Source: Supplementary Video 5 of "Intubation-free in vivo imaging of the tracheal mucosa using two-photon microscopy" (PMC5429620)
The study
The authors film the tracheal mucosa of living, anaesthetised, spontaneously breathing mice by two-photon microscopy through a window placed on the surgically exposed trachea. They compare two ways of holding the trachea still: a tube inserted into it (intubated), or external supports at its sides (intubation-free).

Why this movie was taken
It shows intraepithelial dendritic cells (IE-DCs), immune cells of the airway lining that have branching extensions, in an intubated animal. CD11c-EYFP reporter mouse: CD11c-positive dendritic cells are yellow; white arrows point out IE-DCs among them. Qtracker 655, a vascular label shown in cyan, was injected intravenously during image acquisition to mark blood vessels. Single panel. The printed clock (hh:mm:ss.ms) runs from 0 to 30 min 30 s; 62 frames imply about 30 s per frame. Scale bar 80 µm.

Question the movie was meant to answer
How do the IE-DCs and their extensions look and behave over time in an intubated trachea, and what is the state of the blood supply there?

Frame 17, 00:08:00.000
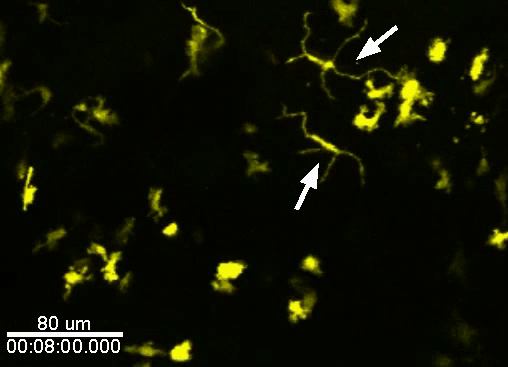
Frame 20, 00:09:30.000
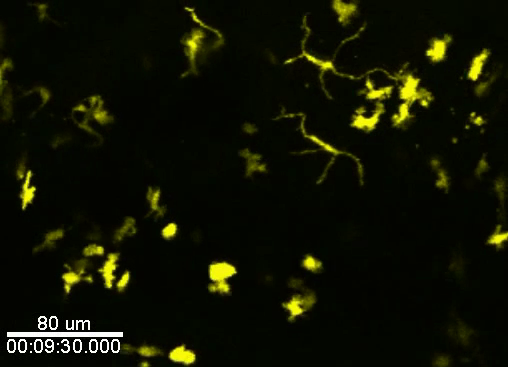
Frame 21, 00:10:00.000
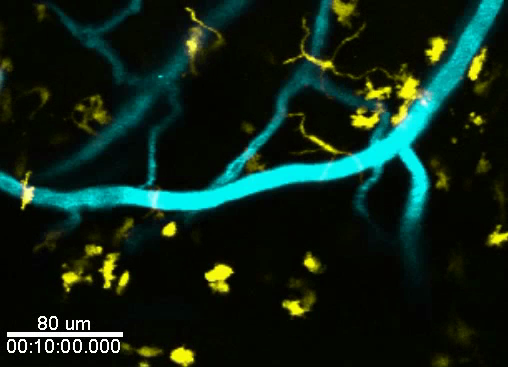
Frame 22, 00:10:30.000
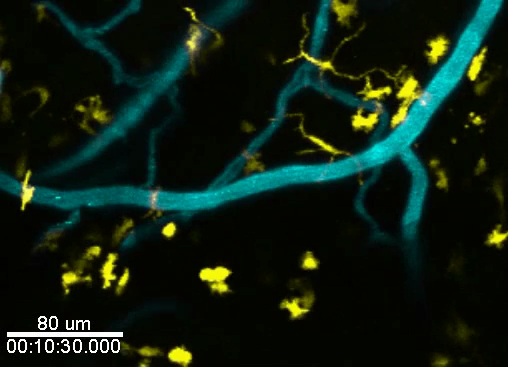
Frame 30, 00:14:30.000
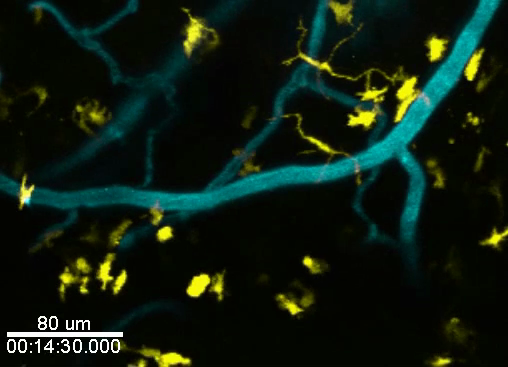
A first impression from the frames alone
A compact cell repeatedly reaches one site on an IE-DC process, then thins into an IE-DC-like shape there. Seen: an upright stalk meets or overlies the process around frames 27-32, is gone by 35, and returns near the same place from about 48. By 58 the compact body has drawn into a continuous hooked slender cell whose upper end lies on the process, and the process looks more sharply peaked at that point than its earlier smooth arch. Inference: a preferred adhesion site, pulling by the attached cell, material transfer, or a subepithelial cell inserting to take up an intraepithelial shape. The descending branch of the same IE-DC was lost 7-9 min earlier, so the newcomer might fill vacated space, but one case cannot show this.

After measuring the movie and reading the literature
Airway immune cell thins out across a neighbour
In one mouse windpipe, part of a bulky immune mass beside a small blood vessel keeps one finger pointed at a neighbouring cell's long arm, then separates, becomes a thin hooked cell and reaches past that arm, with no sign that it pulls on it.

Tests first. The reading of a cell entering the epithelium needs depth, cell identity and persistence. None can be had from Video 5: it is one projection in one cell colour and ends about 3 minutes after the change. The test for pulling was run and gave no significant link. Everything below rests on one event, at 1 of 2 arrowed IE-DCs.

What is seen. A branched dendritic cell of the airway lining (IE-DC) sends an arched process over a bulky CD11c-positive mass. A stalk from the mass meets the process in frames 27-32, is absent in 34-46 and returns by about 50. By 56-58 part of the mass is a thin hooked cell whose upper end lies on the process. The first reader saw this correctly.

What needs correcting. The mass has two lobes, with a small vessel branch between them and thin bridges across it until frames 55-56. Only the upper lobe becomes slender. One colour cannot say whether these were two cells or one. Nor are there independent visits: a single nub lengthens and shortens, and its lobe keeps a nearly constant distance from the IE-DC soma.

Pulling. The process is equally curved with the stalk (0.123) and without it (0.122). It sharpens slowly, most in frames 48-58, but the link to the stalk is weak once time is removed (rho 0.27, p 0.14). In 60-62 the tip reaches beyond the process, which suggests crossing over or under it (inference).

Focus. Deep signal and total bright area decline during the movie, so part of the thinning may be lost depth. IE-DC somata hold, and the tip enters formerly dark space. A similar test of the tail failed its control and is not used.

How general. Of 18-23 segmented CD11c bodies in Video 5, no other makes this change by eye. Two of 4 other movies, both intubation-free, show one comparable bulky-to-slender event each; in Video 8 the depth view suggests flattening under the epithelium, with a neighbour in the slab. Intubation is therefore not required for such a change; its cause is untested.

In print. The paper's text, Figs 2 and 3 and legends do not mention it. Live trachea work already reports dendrites extending and retracting over minutes, which covers the nub. I found no report of the thinning event, within a limited open search.

Verdict. Real cell behaviour, misread in part. Adhesion and pulling are unsupported, transfer is untestable, and entry into the IE-DC layer stays open but unlikely (about 10%).

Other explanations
Subepithelial cell settling at the epithelial base in an IE-DC form (about 12%). For: final shape; in Video 8 (one event) the XZ signal flattens to a band just under the epithelium while a bulky cell becomes thin (the slab also contains a neighbour). Against: no depth in Video 5; about 3 min of slender state; cells in Video 4 revert to compact.
Loss of the thick part from the imaged volume as main cause (about 15%). For: deep-to-superficial vessel signal falls from 0.48 to 0.25; clipped cell signal falls about a quarter; field-wide area of bright yellow falls from about 5,140 px (frame 21) to 4,434 (62). Against: IE-DC soma brightness and the right neighbour's area hold in the late frames; the tip enters dark space and the tail's left end goes from x 346 (frame 49) to 327-334 (59-62). A tail new-territory test gave 30-36%, but its control on the second IE-DC gave 51-59%, so that test failed and does not count.
Adhesion or pulling (about 8%). Against: curvature equal with stalk on and off; tip ends beyond the process. For: slow sharpening, strongest in 48-58; force was not measured.
Material transfer: not testable in one colour. Filling vacated space: the descending branch fades (73 in frame 1 to 10-25 late), but from early on; n = 1, no causal test.

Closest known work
Nearest opened: PMC4366375 (passages read). CD11c-YFP dendritic cells in live mouse trachea explants extend and retract dendrites over minutes in the plane under the epithelium and hardly migrate; mast cells probe vessels. Same: organ, reporter, timescale, so the lengthening and shortening nub is not new. Left as new: one filmed event of a body beside a vessel separating, thinning and reaching past an IE-DC process.
PMC7053491 (passages read): IE-DCs contact CD11b+ phagocytes after fungal challenge. Same: phagocyte to IE-DC contact in inflamed airway. Differs: other partner cell, no shape conversion in the passages read.
PMC3458805 (passages read): motility of CD11c-EYFP airway DCs in lung slices. Same: moving mucosal DCs. Differs: no such contact in the passages read.
Abstract only: PMC2583051, motile dermal DCs beside sessile Langerhans cells; PMC13418046, cells joining the Langerhans network after injury.
Veres 2011 on airway DCs was searched for by title and not found in the open collection, so it could contain the behaviour.

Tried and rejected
Pulling: curvature and apex angle against stalk presence, no significant dependence. First ridge trace followed stalk and arrows; replaced, early frames dropped. Defocus as sole cause: some deep loss, insufficient for the tip. New territory: first version (5%) lost the tail; second gave 30-36% for the tail but its control failed at 51-59% (the lower lobe enters the control area and thin processes shift), so only the tip result is kept. Splice: one large frame change, at frame 21, when dye appears. Field-wide vessel shift is near zero to frame 46, then about 6 px, so displacement was taken from local soma tracking. Depth views of Video 4 missed the cell's slab.

